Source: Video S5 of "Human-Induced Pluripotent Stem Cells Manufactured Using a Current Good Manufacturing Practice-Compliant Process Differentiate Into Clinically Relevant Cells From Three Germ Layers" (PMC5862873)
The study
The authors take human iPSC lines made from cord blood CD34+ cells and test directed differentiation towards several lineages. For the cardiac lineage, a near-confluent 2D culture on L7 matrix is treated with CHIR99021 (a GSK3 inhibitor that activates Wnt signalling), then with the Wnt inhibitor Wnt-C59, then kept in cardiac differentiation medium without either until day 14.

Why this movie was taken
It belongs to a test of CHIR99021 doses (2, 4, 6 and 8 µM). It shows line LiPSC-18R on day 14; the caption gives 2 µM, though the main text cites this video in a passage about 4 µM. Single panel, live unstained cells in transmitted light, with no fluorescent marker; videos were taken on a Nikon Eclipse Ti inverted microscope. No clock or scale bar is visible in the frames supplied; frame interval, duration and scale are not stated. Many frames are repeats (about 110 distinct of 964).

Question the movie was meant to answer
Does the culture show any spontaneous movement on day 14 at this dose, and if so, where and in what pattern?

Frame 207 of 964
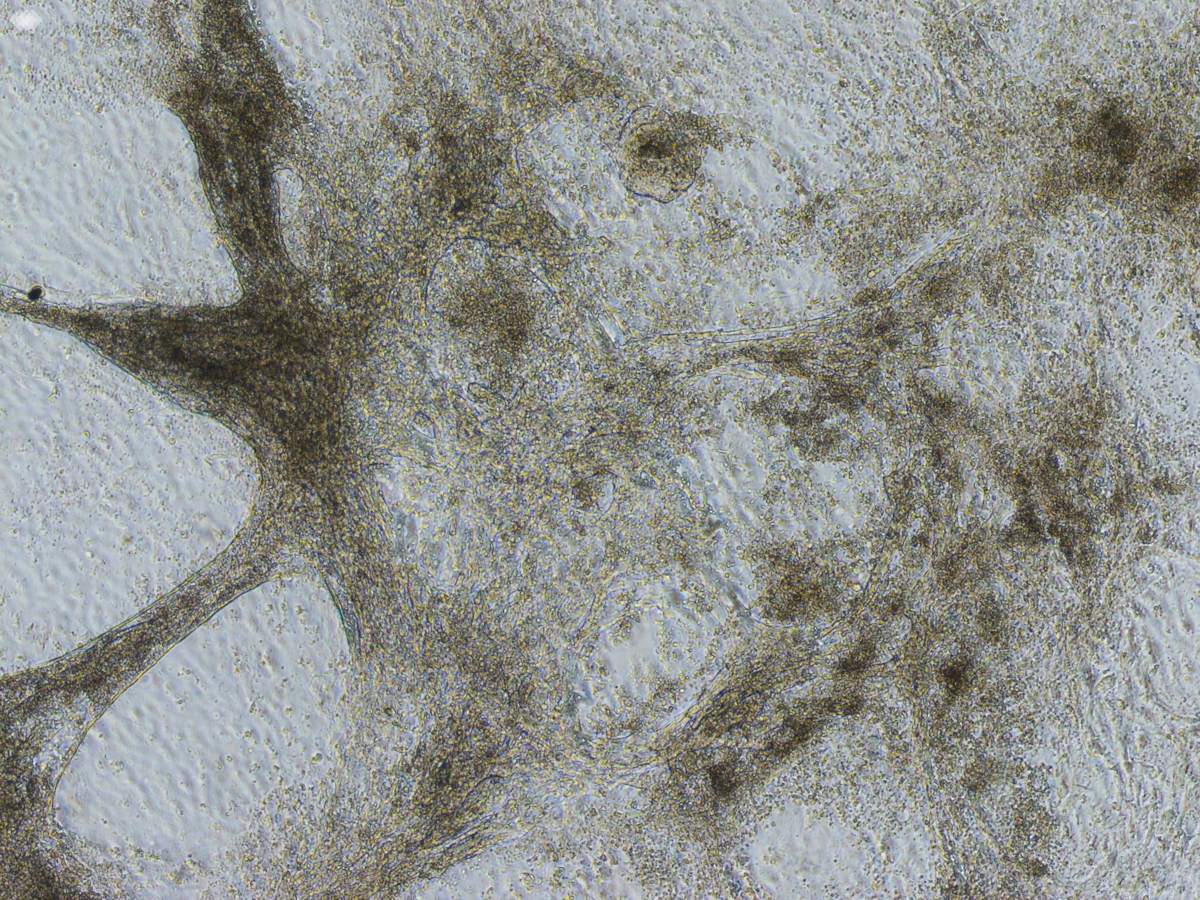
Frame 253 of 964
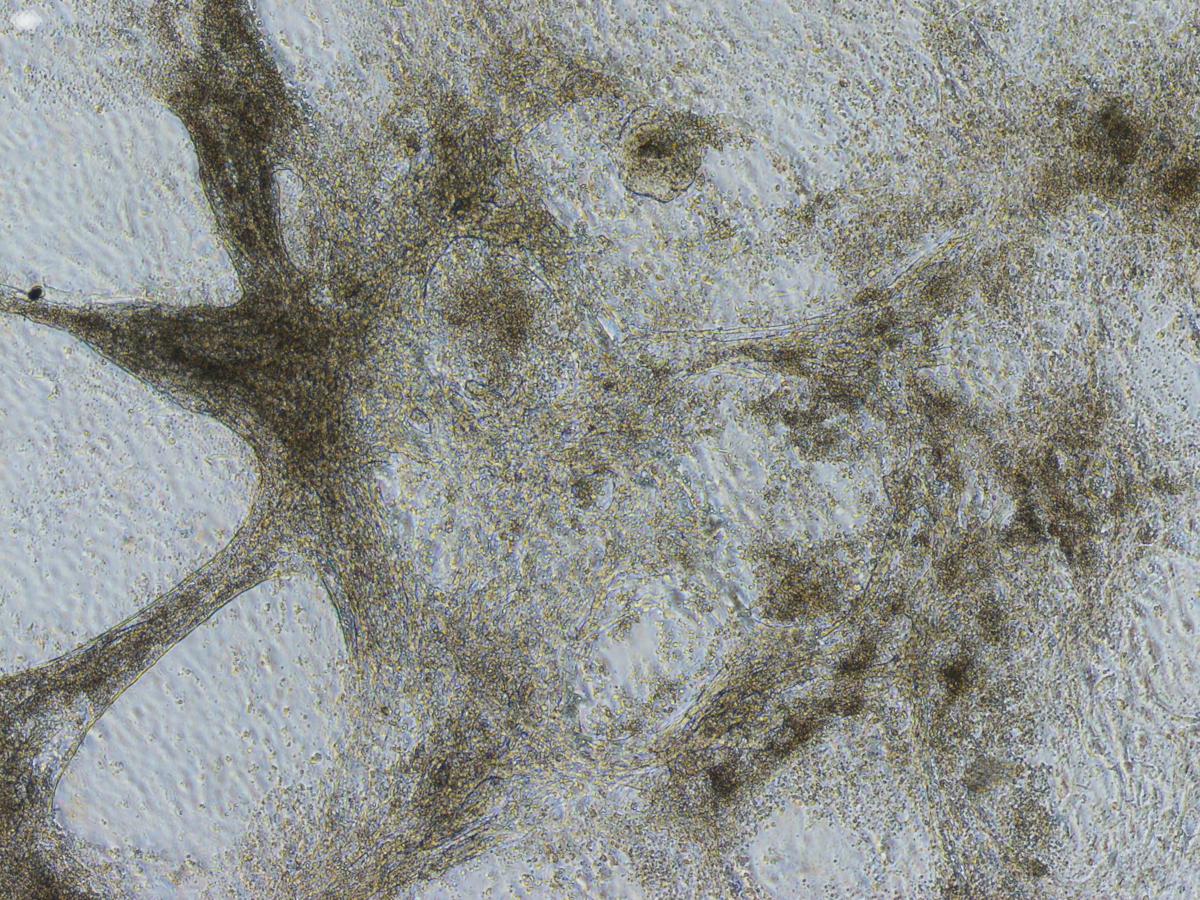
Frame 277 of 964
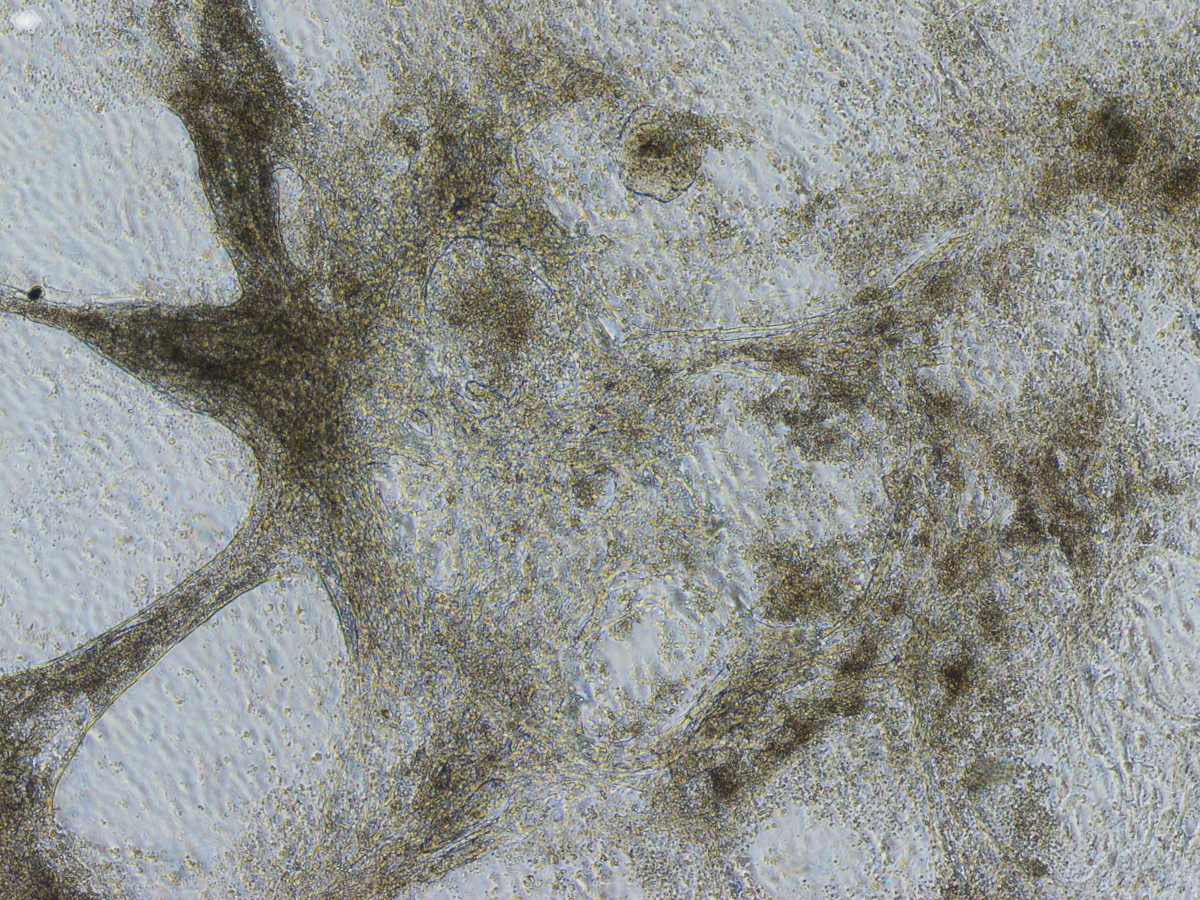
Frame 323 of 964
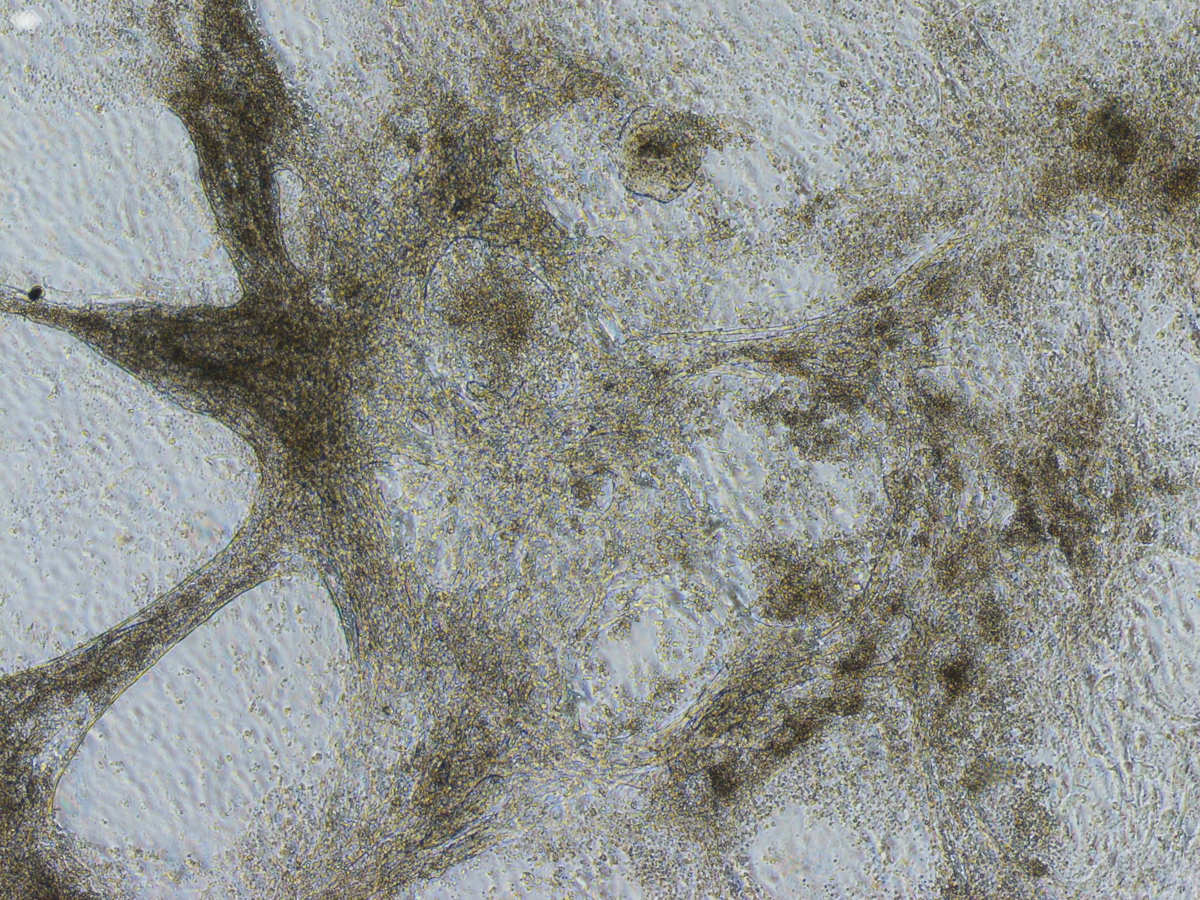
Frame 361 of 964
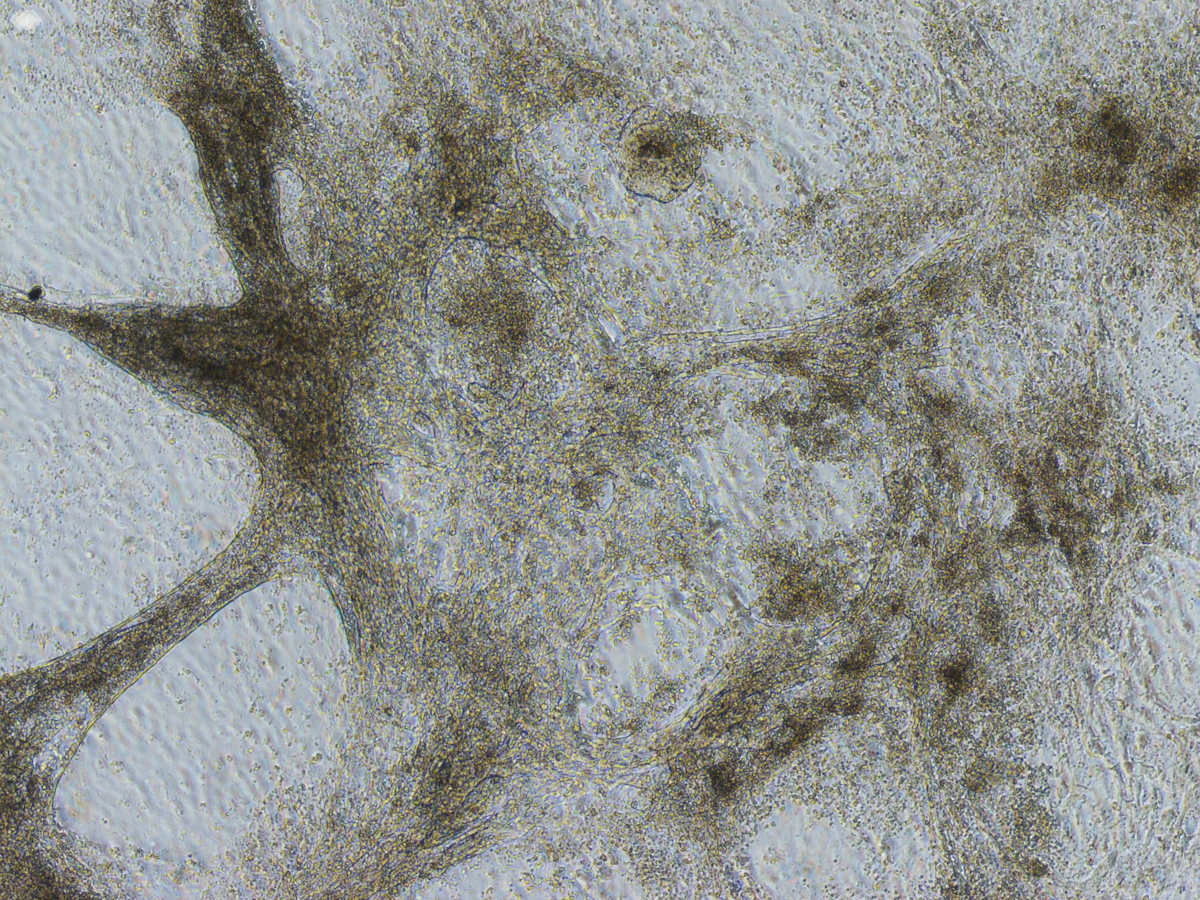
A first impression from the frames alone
Two opposite strokes keep a near half-cycle lag, so two contracting zones may be locked out of step. Seen: in the earlier notes, inward strokes at 207, 345, 461, 575 and 713 are followed by outward strokes at 277, 415, 529, 645 and 783, always 68 to 70 file frames later, in cycles of 114 to 138. Established: gap-junction conduction in one healthy sheet usually makes a field this size contract almost together, and two uncoupled pacemakers would drift in phase. Inference: a fixed, long lag suggests locked zones separated by slow or tortuous conduction, mechanical entrainment, or a faster pacemaker captured on alternate beats by each zone. One contraction plus elastic rebound, or reordering by sparse capture, remains possible.

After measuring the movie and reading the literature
Two neighbouring heart-cell zones beat by turns
In one field of stem-cell-derived heart muscle, two adjoining zones contracted alternately, about half a cycle apart in 5 of 6 successive pairs of strokes, but the recording is too short and too sparsely sampled to show that they are coupled.

Whether the two zones are coupled could not be tested: that needs voltage or calcium imaging, full-rate footage, or cutting the bridge. What is seen is alternation in one field.

Video S5 shows two sets of contracting tissue that take turns. One is the sheet beside the dark trunk. The other is the surrounding ring: trunk junction, dense lower patch and strands right of the pale gap. When the sheet contracts (207, 345, 461, 575, 713, 851) it moves about 2.3 px inward while the pale gap hardly moves. When the ring contracts (139, 277, 415, 529, 645, 783) the low patch and gap move outward by about 3 and 2 px on average, the trunk edge moves the opposite way, and the sheet is stretched. Two tracking methods agree; backgrounds average 0.3 px or less.

The stated lag holds in 5 of 6 pairs. The sixth, 851 to 875, is one image, in a part of the file where images are held and timing is unreliable. The timing is also coarse: about 38 real images, one every 23 frames, so '68 to 70 frames' means three images. Interpolated, the sheet peaks at 0.39-0.51 of the ring's cycle.

Rebound is a poor explanation, because the ring is back at baseline and still while the sheet makes its stroke. Sparse capture may hide the true rate or reverse the order, but with a steady rhythm it should not turn simultaneous contraction into alternation (inference).

Locking is a little more likely than not. Both zones share a mean period and seem to quicken together. In Video S2, better sampled, two neighbouring zones beat at 334 and 421 frames per cycle and slide through each other's phase, so the method detects unlocked zones. S4 and S6 show one dominant mode. Against locking, simulated uncoupled zones within 3% in period and with low jitter pass in 13-30% of runs, return gaps vary from 47 to 67 frames, and the short cycles coincide with the weakest ring beats (415, 529), so lost images could explain them.

The cause cannot be read from transmitted light. Measured fibroblast-bridge delays are milliseconds, and one excitation can produce motion from many sites.

The paper speaks of 'synchronized beating areas' and 'the entire area was beating', without timing, and its Figure 3 shows none. Separate contraction origins (PMC6895104) and phase-locked heart cells (PMC12900431) are known. What is left as new is half-cycle alternation between two zones of one spontaneous sheet, in a single field.

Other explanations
1. One contraction plus elastic rebound (about 8%). For: opposite directions at the junction; the sheet moves in both strokes. Against: low patch and gap return to baseline and stay there for 323-369 while the sheet makes its stroke at 345; the outward stroke is larger (to 5.2 px, against 3.1) and elsewhere.

2. Two uncoupled pacemakers with closely matching periods (about 30%). For: uncoupled zones exist in S2; short record; the 24-frame last pair. Against: needs periods within about 3-5% and chance agreement in cycle changes.

3. Strobing by sparse capture (about 20% that rate or order is wrong). It could change the true rate and reverse which zone leads, but for a steady rhythm and even sampling it keeps half a cycle as half a cycle (inference). S1 has a similar period (about 125 frames) with 6-frame updates, and S6 at the same 23-frame spacing gives a clean fast-contraction, slow-relaxation wave; playback clocks may differ.

4. Dropped images. For: the weak outward beats at 415 and 529 fall in the two 5-image cycles, as if peak images were lost. This weakens the shared-rate argument and leaves the alternation.

5. One wave rotating round the ring (about 5%). For: the junction leads the low patch by about one image at 253 and 759. Against: bimodal phase map, displacement mostly standing (linearity 0.99).

6. Drift or focus: a slow drift exists but backgrounds average 0.3 px or less at strokes, and strokes are local and repeated.

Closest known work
Nearest for the observation: PMC6895104 (opened, passages). Image correlation on beating cardiomyocyte tissue separates primary, secondary, tertiary and small independent contraction origins and their timing. Same: several origins in one culture, from motion alone. Left as new: half-cycle alternation of two zones over several cycles, in one field.

Nearest for the locking idea: PMC12900431 (opened, passages). hiPSC-CM spheroid phase response, entrainment zones, modulated parasystole with conduction delay and alternating beats. Differs: light-paced spheroids, models and patient ECGs, not a spontaneous sheet.

PMC3123623 (opened, passages): cardiomyocytes joined by one or two fibroblasts synchronise with delays of 0.7-11 ms, far shorter than half a beat.

PMC8178324 (opened, passages): two hES-cardiomyocyte clusters joined by contact take a common, longer interval; no antiphase in passages read.

PMC7511828 (opened, passages): one unidirectional excitation gives contraction from multiple sites, and the centre may be passively stretched. This warns against inferring two excitations from motion.

PMC4710702 (opened, passages): calcium synchronisation in iPSC-CM clusters is often regional; no antiphase in passages read.

PMC5797104 (title and abstract opening only): mechanical entrainment by an oscillating probe.

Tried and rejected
Half-period fold at 64.4 frames, as for one faster rhythm: no single waveform; best-fit periods 125-126.
Drift, focus and codec refreshes as source of the strokes: rejected.
Elastic rebound: disfavoured on baseline and location.
Rotating wave: not supported by the phase map.
'Always exactly 3 images' as proof of locking: rejected, since even equal-period oscillators with 8-frame jitter give identical lags only 5% of the time; the statistic tests jitter more than coupling, and the 851-875 pair breaks it.
Frame rate from file metadata: none in the sandbox.
Literature: ten searches of the open set, no direct match; older aggregate and fibroblast-bridge work may lie outside it.

